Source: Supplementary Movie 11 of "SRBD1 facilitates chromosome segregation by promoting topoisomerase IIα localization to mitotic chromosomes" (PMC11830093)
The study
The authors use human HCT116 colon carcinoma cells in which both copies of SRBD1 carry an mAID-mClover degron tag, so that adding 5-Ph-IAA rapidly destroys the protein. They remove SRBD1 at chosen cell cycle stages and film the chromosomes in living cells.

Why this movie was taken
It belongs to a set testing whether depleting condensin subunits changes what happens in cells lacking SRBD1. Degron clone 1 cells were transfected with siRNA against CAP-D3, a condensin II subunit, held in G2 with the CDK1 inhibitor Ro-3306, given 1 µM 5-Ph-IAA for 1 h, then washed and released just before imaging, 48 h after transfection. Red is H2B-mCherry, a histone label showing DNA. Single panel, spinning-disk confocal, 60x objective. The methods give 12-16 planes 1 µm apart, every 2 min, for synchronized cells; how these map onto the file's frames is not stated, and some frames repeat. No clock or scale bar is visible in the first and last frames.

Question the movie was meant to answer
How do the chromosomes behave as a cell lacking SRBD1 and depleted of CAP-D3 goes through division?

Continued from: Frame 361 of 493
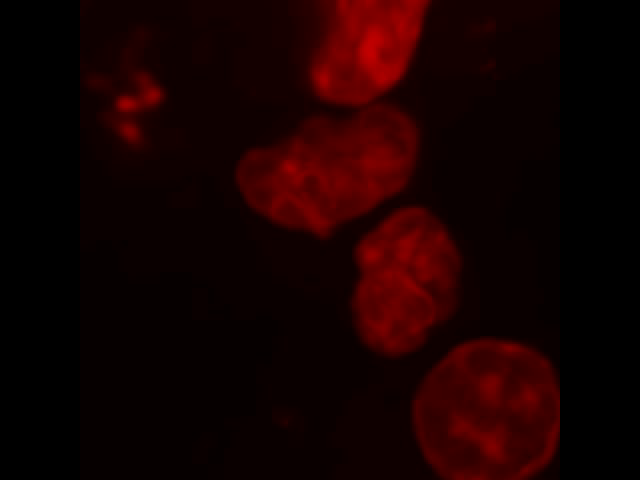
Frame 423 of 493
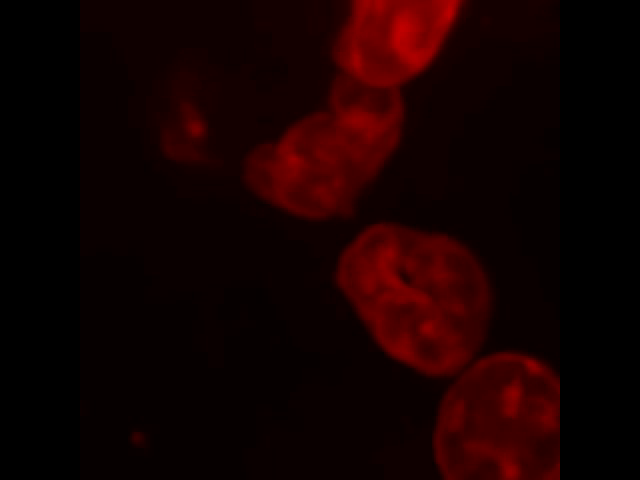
The daughter nuclei continue to grow in early G1, but their envelopes do not round up. The sister that was smaller swells most, its outline growing by about a third: its side notch fills out and its chromatin spreads into a broader nucleus, now at least as wide as its partner. Nuclear import and cell re-spreading would both do this, which supports my earlier reading that the size difference was not unequal DNA. Its internal seam persists and now lines a dark slit, favouring a deep envelope fold over a nucleolus.

The other daughter becomes more lobed. The rounded end it has carried since telophase, until now continuous with the main body, is set off as a dim compartment when a dense chromatin band forms across its neck, just as it comes to lie under the bright neighbour. The opposite end pinches into a small bud. That continuity favours a constricted lobe over a separate micronucleus; folding or squeezing by the neighbour could cause it, as could chromosomes never fully gathered in telophase. The lobes sharpen rather than relax, so my expectation that the shape would partly relax holds for only one daughter.

No chromatin bridge is visible between the daughters. Beside them, bright rod-like bodies about as thick as mitotic chromosome arms brighten, lie for a time in two facing rows without moving apart, then blur and fade. They are probably chromosomes of another mitotic cell drifting through the edge of the imaged depth, though fragments of a dying cell are possible. Linking the misshaping to SRBD1 or CAP-D3 needs controls followed this late.

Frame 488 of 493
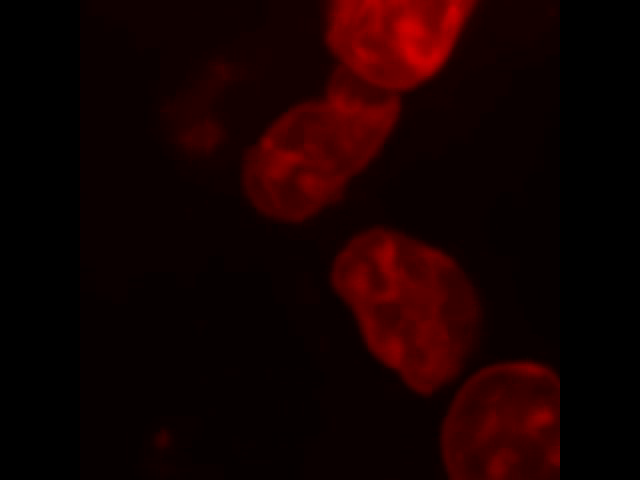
The daughter nuclei are still remodelling their envelopes in early G1, and each relaxes in one place while staying misshapen elsewhere. In the more lobed daughter, the small bud gradually merges into a smoother end, and most of the blunt point facing its sister is absorbed. My last note's sharpening lobes were therefore partly temporary, although rotation could hide a bud. The dim compartment at the other end persists behind a dense chromatin band. The bright neighbour increasingly overlaps it, so crowding may maintain this constriction; a poorly joined lobe or micronucleus remains possible.

In the sister, the dark slit shrinks and then disappears, as a closing envelope fold might, though a focal change could do the same. This nucleus also stops broadening: its flank indents and one end tapers, probably through cytoskeletal squeezing or turning.

Chromatin stays decondensed, with no visible bridge. Bulk segregation has held, but persistent lobing cannot be assigned to SRBD1 or CAP-D3 loss without controls.

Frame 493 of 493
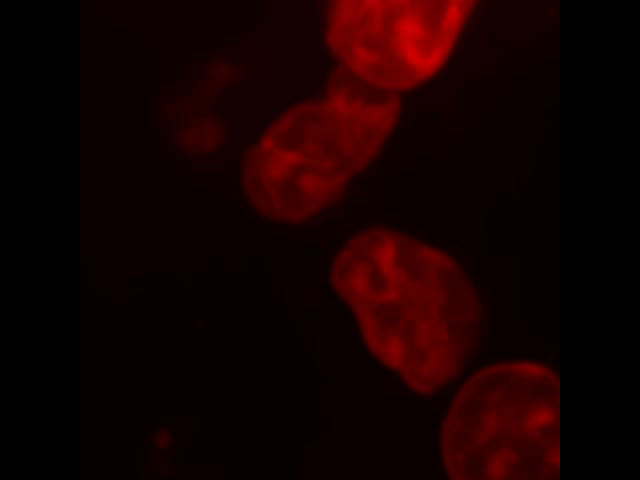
The daughter nuclei show no visible change, so these last images probably repeat one time point and cannot show whether their shapes have settled. One daughter keeps its dim compartment behind the dense chromatin band, under the bright neighbour, and the other keeps its indented flank and tapered end.

The movie therefore ends with two decondensed early G1 nuclei and no visible chromatin bridge. In this cell, chromosomes condensed into distinct arms, congressed and segregated in bulk; the strands seen in anaphase did not persist. In companion movies of cells lacking SRBD1, sisters never parted into two sets after non-targeting siRNA, and parted with a persistent bridge after CAP-H2 siRNA. The division here looks much closer to those of cells with SRBD1 intact. If SRBD1 was degraded and CAP-D3 depleted, lowering condensin II probably relieved much of the block to separation, leaving the remaining condensin activity and topoisomerase II to untangle most sister chromatids.

The lasting lobes could reflect incompletely gathered chromosomes or crowding, and the dim compartment is probably a constricted lobe, although a micronucleus is not excluded. One cell per condition cannot show how often this happens, and how CAP-D3 depletion acts alone remains unseen.

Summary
The cell turned diffuse G2 chromatin into movable chromosomes, then shared the sister chromatids between two nuclei. In other human cells, condensins and topoisomerase II shape and untangle chromatids so that the spindle can part them. The image changes every six frames, giving 83 recorded time points; at 2 min each, as in the methods, the movie spans about 164 min.

After CDK1 release, one of four nuclei entered mitosis. Its chromatin was granular by frame 16 and thick segments by 37. The envelope probably opened around frames 38-49, one end lagging. The spindle gathered the chromosomes into a ring by frame 74, then into a rough plate by 104-166. Anaphase began about 26 time points (roughly 50 min) after the envelope opened, first as a compact mass (frame 197), then a strand-crossed ball (203), then two parting sets (206). One faint thread spanned the gap until frame 229. Decondensing, rimmed nuclei were present by 308. The daughters ended as irregular, probably early G1 nuclei, perhaps kept misshapen by crowding.

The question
In this one cell, chromosomes condensed and individualised (frames 37-50), congressed (74-166) and segregated in bulk (206-244), with no visible bridge from frame 230 onward. The companion movies make this informative. Cells lacking SRBD1 never parted their sisters into two sets after non-targeting siRNA and also failed after CAP-H (condensin I) siRNA; after CAP-H2 (condensin II) siRNA they parted but kept a bridge. Two cells with SRBD1 intact divided much as this one did, though without its lingering thread. The comparison suggests that lowering condensin II relieves the block caused by SRBD1 loss, more completely here than after CAP-H2 siRNA. Perhaps condensin II acts harmfully on chromatids when SRBD1 is missing.

Each condition is a single chosen cell. H2B-mCherry cannot confirm SRBD1 degradation or CAP-D3 depletion, nor reveal ultrafine bridges. Counts over many cells, with CAP-D3 depletion alone, are needed.

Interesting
1. Chromatin at one end of the nucleus condensed or escaped later (frames 37-50), then joined the ring by 74. CDK1 activation or envelope opening may be locally uneven. Moderately sure, since focus contributes. Test: image lamin, a nuclear-import reporter and condensin with H2B in full stacks.

2. One daughter kept a dim compartment behind a dense chromatin band (frames 377-493). It grew from a rounded end present since telophase and was set off as the bright neighbour came to overlap it, so a constricted lobe is likelier than a micronucleus. Moderate confidence. Earlier kinks and lobes also occur in SRBD1-intact daughters, whose movies end too soon to compare this late shape. Test: three-dimensional lamin B1 and centromere imaging, plus sparse plating.

3. Trailing arms matched those of SRBD1-intact cells, but a faint thread lasted about three time points after the sets parted (frames 212-229), which neither of those cells showed. It could be a late-resolving linkage, cleared by topoisomerase II, or touching arm tips. Low confidence. Test: image PICH, measure thread lifetime in many cells, and inhibit topoisomerase II at anaphase onset.

